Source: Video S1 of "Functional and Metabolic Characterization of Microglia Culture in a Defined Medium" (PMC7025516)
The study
The authors isolate microglia from the brains of postnatal rats by magnetic sorting with CD11b microbeads, grow them in a chemically defined, serum-free medium containing TGF-β2, cholesterol and M-CSF, and compare their form, markers, functions and metabolism with those of microglia from mixed glial cultures grown in 10% fetal bovine serum.

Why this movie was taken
It is the serum-free half of a pair of live recordings used to track single cells; the other movie shows microglia in serum. The cells here come from P12 rats and have been 3 days in culture in a glass-bottom dish. No added stimulus is mentioned. It is a single phase-contrast view in grey levels, with no fluorescent marker, taken on a Nikon Biostation IM-Q at 37°C culture conditions not further detailed. One frame was taken per minute for 3 h (181 frames), played at 7.2 frames per second. No clock or scale bar is visible, and the scale is not given.

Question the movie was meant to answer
How do microglia kept without serum behave over time, and do the cells or their processes move, how far and how fast?

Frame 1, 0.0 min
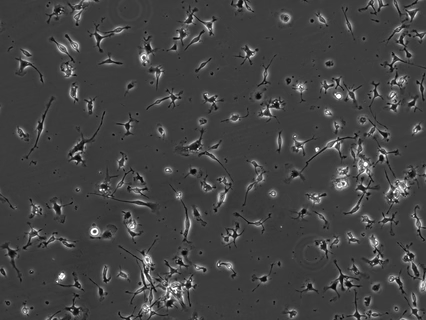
These are microglia, the brain's resident macrophages, taken from young rats and kept three days without serum, neurons or astrocytes. In brain tissue, the microglial cell body largely stays put while actin-driven processes extend and retract, sampling the surroundings and contacting synapses and debris. Neighbouring cells normally supply the signals that sustain this state. Here the medium replaces some of them: M-CSF acts through the CSF1 receptor to support survival, TGF-β2 favours a homeostatic programme, and cholesterol supplies a lipid that astrocytes would normally provide. Serum, which healthy brain tissue rarely meets, tends to push microglia toward a reactive state in other work. The recording asks whether unstimulated cells move bodily, move only their processes, or both.

At the start, most cells are attached and polarized or branched. Some are bipolar with one or two long processes; others send several short, knobby arms from a compact body, simpler than the fine arbors seen in tissue. Few are spread flat. Most cells sit apart, but some gather in dense, bright clumps, perhaps around debris or dying cells. Scattered round, bright cells are probably poorly attached, dying or dividing; one frame cannot distinguish these, nor reveal whether any process is growing.

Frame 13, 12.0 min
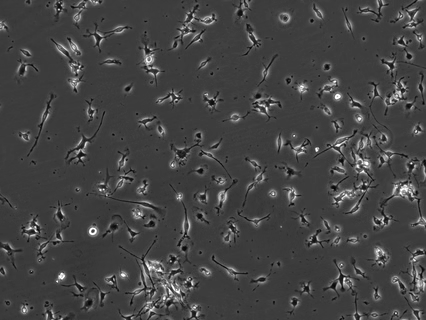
Even without an added stimulus, these microglia remodel their processes within minutes, and some move bodily too, so basal motility persists without serum. One small branched cell near the right-hand clumps shifts about one body length, briefly holding out a single long process behind it and then pulling it in. Actin polymerisation probably pushes arms out, while actomyosin contraction and adhesion release withdraw them and bring the body along.

Motility is uneven. Several long bipolar cells hardly move, perhaps because they adhere firmly at both ends. Yet a long cell beside the same clumps keeps a process stretched toward a neighbour for about 10 min, then shortens it abruptly, ending the apparent contact.

The clumps are also active: one tightens as cells bridge into it, while a rounded pair loosens and sends out arms. Thus some bright, compact cells are living microglia changing shape. Several isolated round cells stay unchanged, with no visible division; their viability remains unclear.

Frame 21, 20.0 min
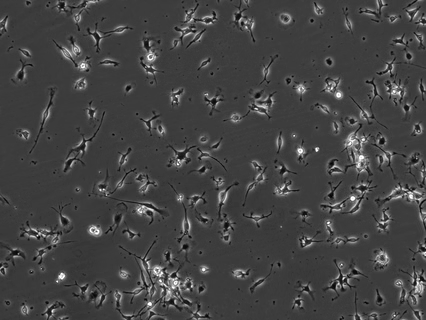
The microglia now contact and handle one another as well as remodel. A branched cell left of the right-hand clumps swings its arms toward an isolated round cell and touches it by 15 min. By 20 min the two form one bright mass. This may be the start of phagocytosis or just adhesion; no engulfing cup is resolved.

Rounding is partly reversible: a round cell above the clumps flattens, rounds again, then flattens. Nearby, a branched cell becomes bright and compact within about 4 min, probably by actomyosin contraction and adhesion loss. An arm-bearing cell shortens its long process and is drawn into the clump, while a neighbour slides toward it trailing a thin tail.

At lower left, a round cell that had been unchanged elongates by 15 min and looks two-lobed by 20. This could be cytokinesis, which M-CSF can support, but blebbing would look similar until separate daughters appear.

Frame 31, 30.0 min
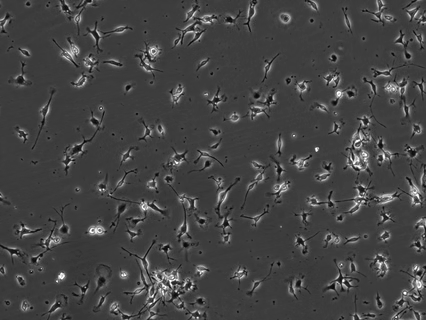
Cell division now looks likely in this serum-free culture: the two-lobed cell at lower left has resolved into two similar round bodies lying side by side. This strengthens cytokinesis over blebbing, although neither daughter has spread. M-CSF, supplied here, probably supports such proliferation; it raises the dividing fraction of cultured adult human microglia (PMC3729740).

Left of the right-hand clumps, the branched cell that had rounded up by 18-20 min re-extends. It sends a process to a small bright particle, touches it by 24-25 min, then shortens it within about 2 min. The particle stays exactly in place, so this was probing without uptake. The pair that joined by 20 min lies below this cell; the round partner's outline stays distinct against its neighbour's side through 30 min, so adhesion fits better than phagocytosis.

Contacts are also broken and remade. Below these clumps, a small round cell separates from its neighbour by 22 min, stays rounded, then darkens and puts out short projections by 30 min, probably re-adhering. Nearby, an elongated cell leaves one cluster and joins a thin chain of cells, while a compact rosette opens into arms. The clumps are therefore dynamic, reversible assemblies.

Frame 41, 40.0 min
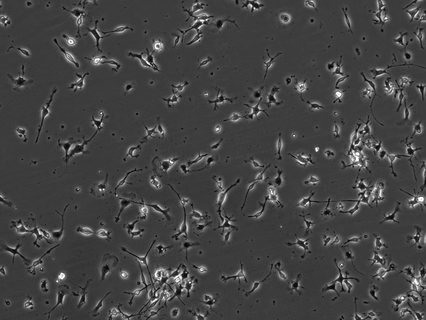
The likely division now looks complete: the two round bodies at lower left separate from about 33 min, then lengthen and flatten into two similar spindle-shaped cells by 40 min. This makes blebbing unlikely and shows that daughters can re-adhere within about 10 min of looking like a round pair, so the serum-free culture supports proliferation as well as survival.

Other cells change shape without dividing. In the chain below the right-hand clumps, an elongated cell turns knobby within 2 min, then gathers into a compact bright body, probably as adhesions release under actomyosin tension. Beside it, a thin process stays taut throughout, so retraction is controlled cell by cell. To the left of the clumps, a cell holds out a long arm for several minutes, then shortens it by 40 min.

A few cells instead spread thin, rounded sheets, probably lamellipodia built by branched actin; one appears left of centre by 37 min. Microglia here thus switch between probing arms, compact bodies and broad spreading.

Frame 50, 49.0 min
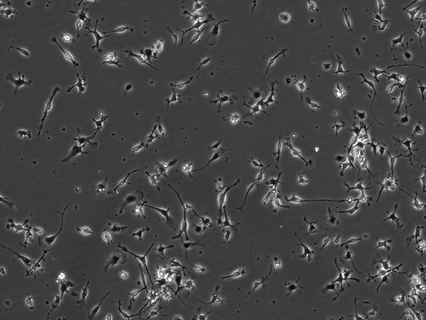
Microglia here repolarize rapidly, and some use stable contacts while moving. Left of the right-hand clumps, a branched cell compacts by 43 min, then extends again and is strongly bipolar by 48-49. Actomyosin contraction probably reset its shape before actin growth and new adhesions set a new axis.

Below it, a microglial body glides away from the clump while its long process stays attached there, lengthening and becoming more distinct. The tip is thus probably a firm anchor. A small round body along this process shifts toward the clump, possibly a cell crawling on it, though transport of debris is not excluded. By contrast, a cell just beneath seems to lose its arm's contact with the process by about 48 min.

Beside the clumps, a bright cell rounds and travels roughly one body length, meeting a neighbour's process by 46-48 min.

Spreading is also reversible: the broad sheet left of centre is gone, while a cell near the top has spread a new one. One daughter keeps its spindle shape, but its sister has rounded again, so its re-adhesion was not stable.

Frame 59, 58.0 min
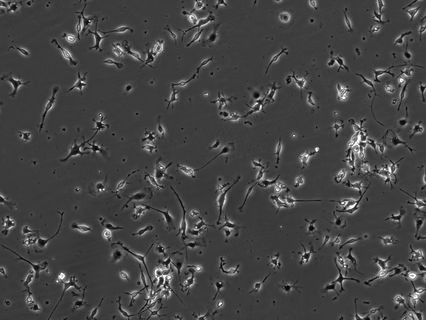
These microglia keep cycling between anchored, compact and probing states. The bipolar cell left of the right-hand clumps stays stretched until about 52 min, then pulls in both ends to become compact and bright by 55-56. This fits actomyosin contraction as adhesions release. By 58 min it has a new arm reaching the same bright particle probed earlier. The particle remains distinct, so repeated sampling, not uptake, is what the movie shows.

Just right of the clumps, one cell fans out a broad sheet from 52 min while keeping a tail, as if actin-driven spreading were setting up a front and rear. Another leaves the clump's lower edge and is a separate, compact cell by 58.

The long tether below begins to fail as its cell body packs into the neighbouring cluster. By 57-58 min its outer part has thinned to a barely visible thread before a short stub at the far end, while the stretch near the body stays straight. The small body along it has drifted slightly back, arguing against steady one-way transport. Elsewhere, two elongated cells meet end to end by about 54 min and remain joined.

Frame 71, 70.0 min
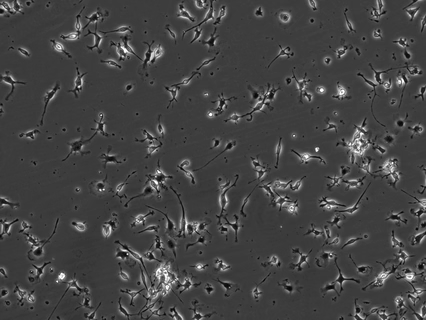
A long-lived attachment finishes failing here, showing that even stable-looking anchors are temporary. The tether below the right-hand clumps, already interrupted near its far end, still covers about half of the gap at 60 min, shortens sharply by 61 and is all but gone by 62. The cell's body is not dragged toward the far end, so tension in the process probably drew it back once its outer attachment gave way; a faint thread seen ahead of its tip to 61 could be a retraction fibre. The group it belonged to then loosens, and several elongated cells become distinct by 66-70. At the former anchor site, a small cell below stretches an arm up to a neighbour around 60-64, then pulls it in and rounds up by 66.

The cell near the bright particle goes from compact through several short arms to strongly bipolar by 68-70, leaving the particle outside.

Front-rear polarity can be lost or kept: the fan-shaped cell beside the clump loses its tail and becomes a small, flat disc, while lower down one cell spreads a curved sheet as its neighbour moves away, trailing a long process. The upper clump meanwhile tightens.

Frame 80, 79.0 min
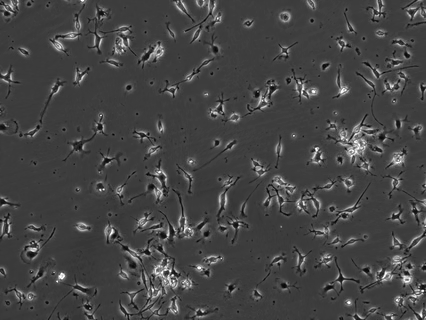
The microglia keep trading partners, and the most sampled target is now covered. The cell by the bright particle pulls in its left arm by 73 min and its right arm over the next few minutes, then turns a short arm toward the particle by 76. By 78-79 its body lies against or over the particle, closer than in earlier probing. This could be the start of uptake, but no cup or internalised particle is resolved, so adhesion or simple overlap remains possible.

Below, a cell beside the long-tailed cell becomes compact, leaves a small round body behind and moves about one body length left, meeting the neighbouring group by 78-79. That group has meanwhile opened into long arms. Another small cell slides in against the long-tailed cell from about 74, while the long process persists, so its probable anchor tolerates new contacts.

The clumps reverse their tightening: the upper one loosens and puts out arms from about 76, and its lower neighbour resolves into a compact cell and a branched one, probably as cell-cell adhesions yield to traction.

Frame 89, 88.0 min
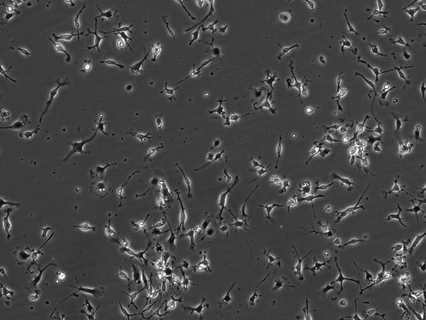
Attachment is again partial and quickly reset, so these microglia gain and lose partners within minutes. The cell at the sampled particle lengthens from 82 min, and by 84-86 a bridge of cells links it to the clump. A bright spot stays in place within its outline as its arms move. If this is the particle, it is covered but not carried, leaving uptake unproven. By 88 a dark, round cell has shifted over to touch it.

Rounding does not mean immobility: a small cell leaves a branched neighbour above the clumps, darkens as it flattens, travels about two body lengths, then rounds up bright by 88. To the clump's right, a branched cell parts from the tip of a neighbour's long process at about 81 min. The process stays out as a free arm and shortens only slowly, whereas the branched cell pulls in its own opposite arm between 83 and 84, so adhesion release and retraction are separate steps. In mid-field, a long-tailed cell instead shortens as its body moves toward the tail tip, which holds its place and probably acts as an anchor.

The group below the clumps, open at 79, contracts into compact masses and separate cells.

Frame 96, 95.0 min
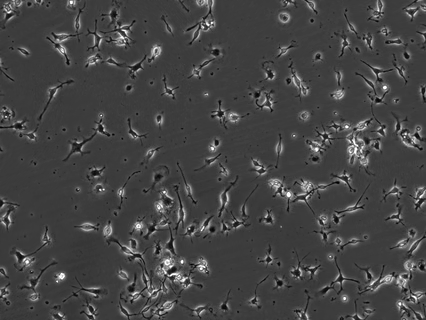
The microglia regroup into chains here, as compact cells resume making arms. Below the right-hand clumps, the separate masses seen at 88 min put out arms and by 92 form an almost continuous row. One cell in it then rounds up bright from 93 without visibly breaking the row, so contraction need not end contact.

Just below, a mass resolves into two cells by 92. One lies next to an isolated round cell that dims and shifts toward it, and by 95 they form one compact pair. Adhesion or early uptake are both possible; no engulfment is resolved.

At the sampled particle, the bright spot stays put while the dark round cell slides around to the far side, so it remains unmoved. A branched cell there keeps a thin link to the clump from about 92.

In the lower left-centre, a cell spreads a broad, curved sheet, probably a lamellipodium. Near the top left, a bright round cell flattens and approaches its neighbour, confirming that rounding is reversible.

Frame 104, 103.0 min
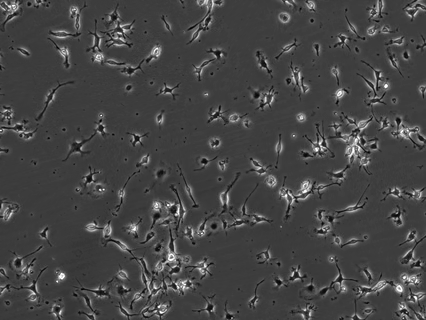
Contact gives way to redistribution here: the row below the right-hand clumps breaks at one end as its members pull in and re-extend arms. One cell withdraws a long process between 96 and 98 min. The bright round cell in the row loses its rounded look by 98, and the cells there extend an arm downward by 102, as the left-hand mass becomes a separate, bright round body. Adhesion release and new actin protrusion probably act side by side.

The compact pair just below does not progress to uptake: its bright member lengthens by 98, reaches the branched cell beneath, and the group opens into several darker cells. Farther right, a small round cell shifts onto a branched cell's arm by about 100-102 and the two compact together; engulfment is unresolved.

Beside the sampled particle, which has not moved, cells raise new long arms while the dark neighbour edges away and grows projections. In mid-field, a small cell that had crawled up to a stationary dark neighbour and rounded against it flattens at 100 and overlaps it by 102-103. Two dark bodies can still be made out, so overlap is likelier than uptake or fusion.

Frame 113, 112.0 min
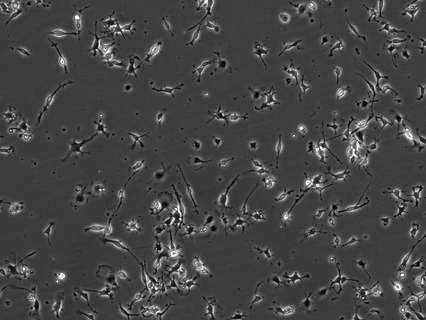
Close contact ends without uptake here, while other cells stretch and separate. In mid-field, the overlapping pair comes apart: two bodies are distinct by 104-106 min, and from 108 one moves off while the other stays in place, leaving them over a body length apart by 112. The one that leaves appears to be the small cell that had crawled in and rounded against this stationary neighbour, so a passing encounter fits better than cytokinesis or completed engulfment. Nearby, a small round cell migrates about two body lengths, then flattens.

In the row below the right-hand clumps, the end cell pulls away from about 108, drawing out a long, thin link to the bright mass without breaking it, and leaves a small cell behind. Its body is bright and compact by 112, probably with tension along the link. Farther right, the small cell that had compacted against a branched cell's arm rounds up at its edge by 106-107, slides off around 108 and is separate by 112, still intact, so that contact too was adhesion and release.

Lower left, a cell spreads a broad, curved sheet by 110, probably a lamellipodium.

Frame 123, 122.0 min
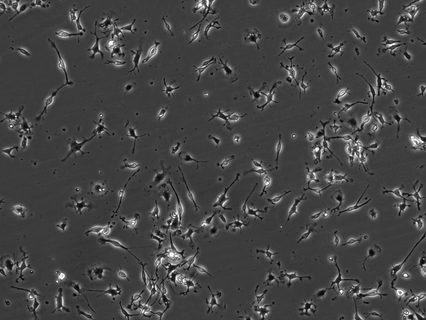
These microglia break one drawn-out link, then rebuild their polarity. Below the right-hand clumps, the end cell stays tethered to the bright mass until about 116 min, then is free by 118. Its body lengthens along the former link into a spindle by 119-120, then shortens, so tension probably recentred the cell once its attachment to the mass failed. The mass joins its neighbour in a row at 117-119, which splits into separate groups by 122.

Farther down, two tailed cells each hold a curved sheet opposite the tail from 114 and advance behind it, the lower one by about one body length, the upper one, near a V-shaped cell, by somewhat less. Here spreading does accompany directed migration, probably driven by branched actin at the front. The lower-left sheet likewise leads its cell, which moves about one body length toward it by 120 before the sheet gives way to short arms by 122.

At upper left, two long cells meet end to end by 117 and stay joined. Beside the sampled particle, which remains in place, a bright round cell moves into the adjoining group.

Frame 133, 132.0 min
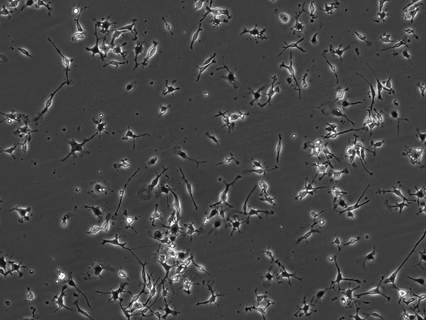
Single microglia converge on a neighbour here, showing that whole-cell migration as well as process probing supplies new contacts. Below the right-hand clumps, a small round cell moves steadily about two body lengths and reaches the V-shaped cell by 132 min. From the other side, the upper tailed cell folds up its curved sheet by 124-125, becomes a dark, compact body by 127 and ends against the same cell. The lower tailed cell also folds its sheet by about 124 and stops advancing, so both spells of directed spreading were brief. A shared cue could draw the two cells to the V-shaped one, but chance encounter is just as possible.

The bright mass above resolves into two bodies from 129; by 132 the lower one also lies near this group. It was already a multicellular-looking mass, so loosening is likelier than division. Nearby, an elongated cell shortens toward its attached neighbour from 129, probably by actomyosin pulling against a held contact.

Elsewhere, two branched cells left of centre join arms around 127 and part by 132, a contact lasting only minutes. The sampled particle remains in place, still covered by a knot of cells.

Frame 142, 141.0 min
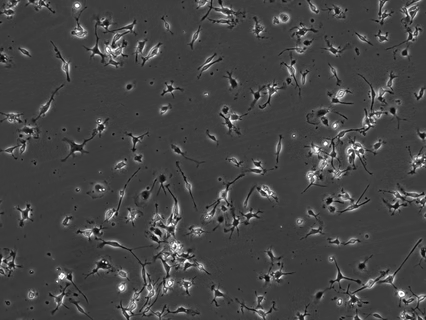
Contact again fails to commit these microglia to attachment or uptake. Below the right-hand clumps, a small round cell meets a branched neighbour by 134 min, passes to its other side by 136-138, and is separate and still intact by 141. This passing encounter shows a cell migrating around a neighbour, with no engulfment. The group gathered at the V-shaped cell packs into a bright mass, then begins to open into dark, round bodies by 140-141, while the V-shaped cell keeps its two arms.

A branched cell above instead joins the clump's lower edge, compacting from 134 and becoming round and bright by 140 with thin processes trailing behind, probably held by residual adhesions as its body contracts.

At lower left, another branched cell pulls in its arms and is a bright ball by 136, remaining so at 141; detachment or mitotic rounding are both possible. The long upper-left pair has parted by 141, so even that end-to-end contact was temporary. The sampled particle is still covered by cells and still has not moved.

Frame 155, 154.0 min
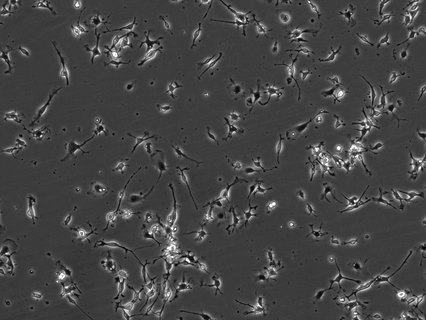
Migration, not just an arm, brings a microglial cell to a bright particle this time. It is a second, smaller particle beside the stationary spindle left of the right-hand clumps; the larger one sampled earlier stays put under its group of cells. Above and left of the clumps, a cell with a curved sheet and a bent tail straightens by 148 min into a clear front and rear, then advances sheet-first. Its front reaches the small particle around 150, and by 153-154 the particle lies within the cell's outline, hardly shifted, with the sheet's dark rim curving around its far side. Branched actin probably drives this front. Simple spreading over the particle or early uptake would both fit, since the rim could be an ordinary ruffle or a cup.

The long bridge from the upper group to the left-hand clump detaches by about 145, then shortens toward the upper group, so adhesion failed at the clump end. A round body meanwhile drifts steadily out into the space between the clumps.

The group at the V-shaped cell opens further: one dark round cell draws out an arm by 148 and is separate and branched by 154. To its left, a cell rounds up by 148 and looks two-lobed by 154; early cytokinesis is possible but unproven.

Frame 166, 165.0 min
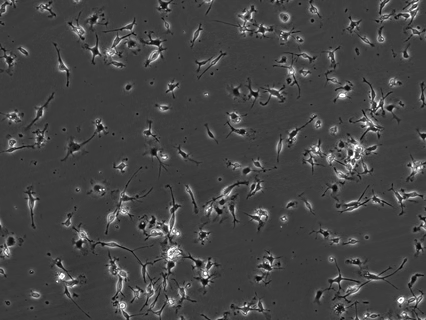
A possible apoptotic-type body meets a motile microglia here. Below and left of the right-hand clumps, the bright two-lobed cell does not resolve into two daughters. It becomes a knobbly cluster of several lobes by 158-160 min, so blebbing, possibly from a dying cell, now looks likelier than the cytokinesis raised earlier. A branched neighbour advances as this body shifts toward it, touches it around 158-160, and by 165 the two form one compact mass with arms. Adhesion or the start of efferocytosis both fit, since no engulfing cup or internalised body is resolved.

By contrast, a branched cell below the clumps stretches an arm to the spindle-shaped neighbours by 160, holds it until 163, then largely withdraws it by 165, probably as adhesion yields to contraction.

The cell that reached the second, smaller particle loses its broad front and narrows into a spindle, so its directed spreading was brief. The particle is no longer fixed: by 156-157 it sits about a quarter of a body width nearer the cell body, then lies at the body's edge as the body comes up to it. It could be riding on the withdrawing sheet or just inside it; uptake remains unclear.

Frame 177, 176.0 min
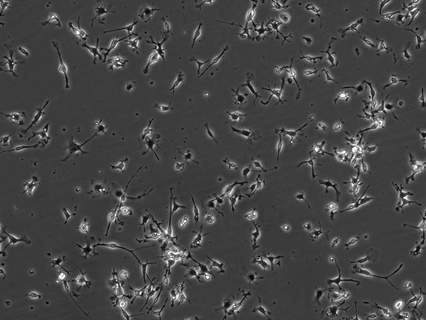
The small particle comes back into view here, which counts against stable uptake. The spindle-shaped cell that reached it compacts by 169 min, then sends an arm to its left-hand neighbour's tip from about 172. By 174-176 a bright spot like the particle lies just outside its body, about half a body width from where the particle first lay. If this is the same particle, the cell moved it but did not keep it. The larger particle sampled earlier is still covered and still in place.

The suspected apoptotic-type body is not consumed either. Its microglial partner lengthens away from 167 and by 176 is a branched cell below the bright, still-lobed body, joined to it only by one thin process. Brief contact or failed engulfment fits better than completed efferocytosis.

Below the right-hand clumps, the left member of the spindle group pulls in, rounds up by 170 and separates, probably by contraction and adhesion release. Another cell leaves the clump's lower edge, rounds by 170 and is back among branched processes by 174-176. A small compact cell migrates steadily about two body lengths, reaching a branched cell by 174-176.

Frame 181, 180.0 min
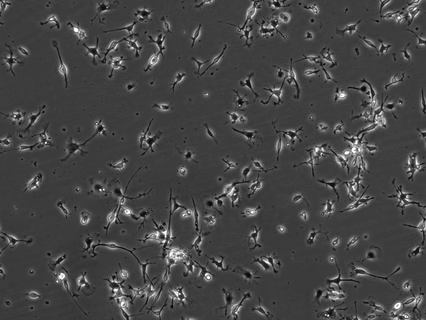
The recording ends as it began, with unstimulated microglia exchanging contacts and recovering from rounding. The body earlier suspected of apoptosis, still bright above its branched neighbour, puts out a short arm by 177 min and lengthens through 180, so it is probably a living, motile cell. The neighbour's thin link to it is gone by 180 and it re-branches. The cell that rounded and left the spindle group likewise regrows arms by 179-180, while a small round cell leaves a branched partner and moves about one body length. Meanwhile a spindle cell meets the branched cell below it.

The cell beside the small particle withdraws its long trailing process by 178, and the bright spot stays outside it, slightly farther off by 180, which further weakens uptake. The larger particle, covered by cells since about 79 min, ends exactly where it began.

Over 3 h, processes remodel within minutes. Some bodies migrate about two body lengths in roughly ten minutes, often reversing or pausing, while others barely move. Actin protrusion, contraction and adhesion turnover probably drive this. One division looks likely; phagocytosis remains unproven.

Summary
Rat microglia, supported by M-CSF and TGF-β2 without serum or neighbouring brain cells, stayed motile for 3 h without an added stimulus. They cycled between branched, spindle, compact and briefly sheet-like states, with no visible culture-wide shift to one form. Actin growth, actomyosin contraction and adhesion turnover probably drive this cycle.

Arms extended and withdrew within minutes from the start. A rounded body at lower left became two spindle-shaped cells between 14 and 40 min, a likely division. A process held out from about 30 min spanned a gap of about four body lengths at 49, thinned near its far end by 57-58 and had pulled back by 62. Cells gathered into a row by 92, which broke up by 102. Sheets led directed migration around 110-122 but were folded by 125.

Contacts ranged from minutes to hours: two cells left of centre stayed linked in every frame checked from 60 to 180 min. Rounding was often reversible: one body suspected of dying at 165 regrew an arm by 177. Two apparent fusions or uptakes, in mid-field and at right, came apart by 112 as intact cells. Clumps persisted while their members changed.

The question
The movie largely answers the question in body widths, not in micrometres. Both processes and whole cells clearly move. Arms change over about 2-10 min, although a few are held for half an hour. Among isolated cells that could be followed, the typical shift was only about 0.2 body widths in 10 min; about one in seven such intervals exceeded half a body width. The fastest, small cells covered about 1.3-1.4 average body widths in 10 min, for example in mid-field at 80-90 and below the clumps at 167-176. Automatic following loses fast cells, so it underestimates the top speeds. With bodies assumed to be about 10 µm wide, those would be roughly 1.4 µm/min, but without a scale this is only a guess; rat or mouse microglia differ with substrate, and one study of primary microglia, imaged every 30 min, gives a mean near 0.1 µm/min in open culture (PMC3853476).

Movement is uneven: a spindle cell left of the right-hand clumps keeps nearly the same place throughout. In the companion serum movie the same measure gives about half as much movement per body width. Those cells are P0 and more crowded, and each condition is one field, so this pair cannot show that removing serum is the cause.

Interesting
First, stationary spindles persist beside migrating cells. This could reflect stronger adhesion or distinct cell states. I am confident of the difference but not its cause. Tracking cells, then staining the same ones for paxillin and P2RY12, would test this.

Second, rounding has several outcomes: re-spreading is clear, division is likely once, and death is unproven. Contraction may reset polarity before a new front forms. A nuclear dye with annexin V would separate the outcomes; blocking myosin II would test the mechanism.

Third, cells treat two bright particles left of the right-hand clumps differently. The larger is probed at 25, 58 and 76 min and covered from about 79, yet it never moves, as if stuck to the glass. The smaller lies still until a migrating sheet reaches it at 150, then shifts with the cell and ends outside it, probably about half a body width or more from its start. Probing and handling are fairly certain; uptake is unproven for both. pHrodo-labelled particles, loose or fixed to the glass, with or without phosphatidylserine, would test recognition and uptake.

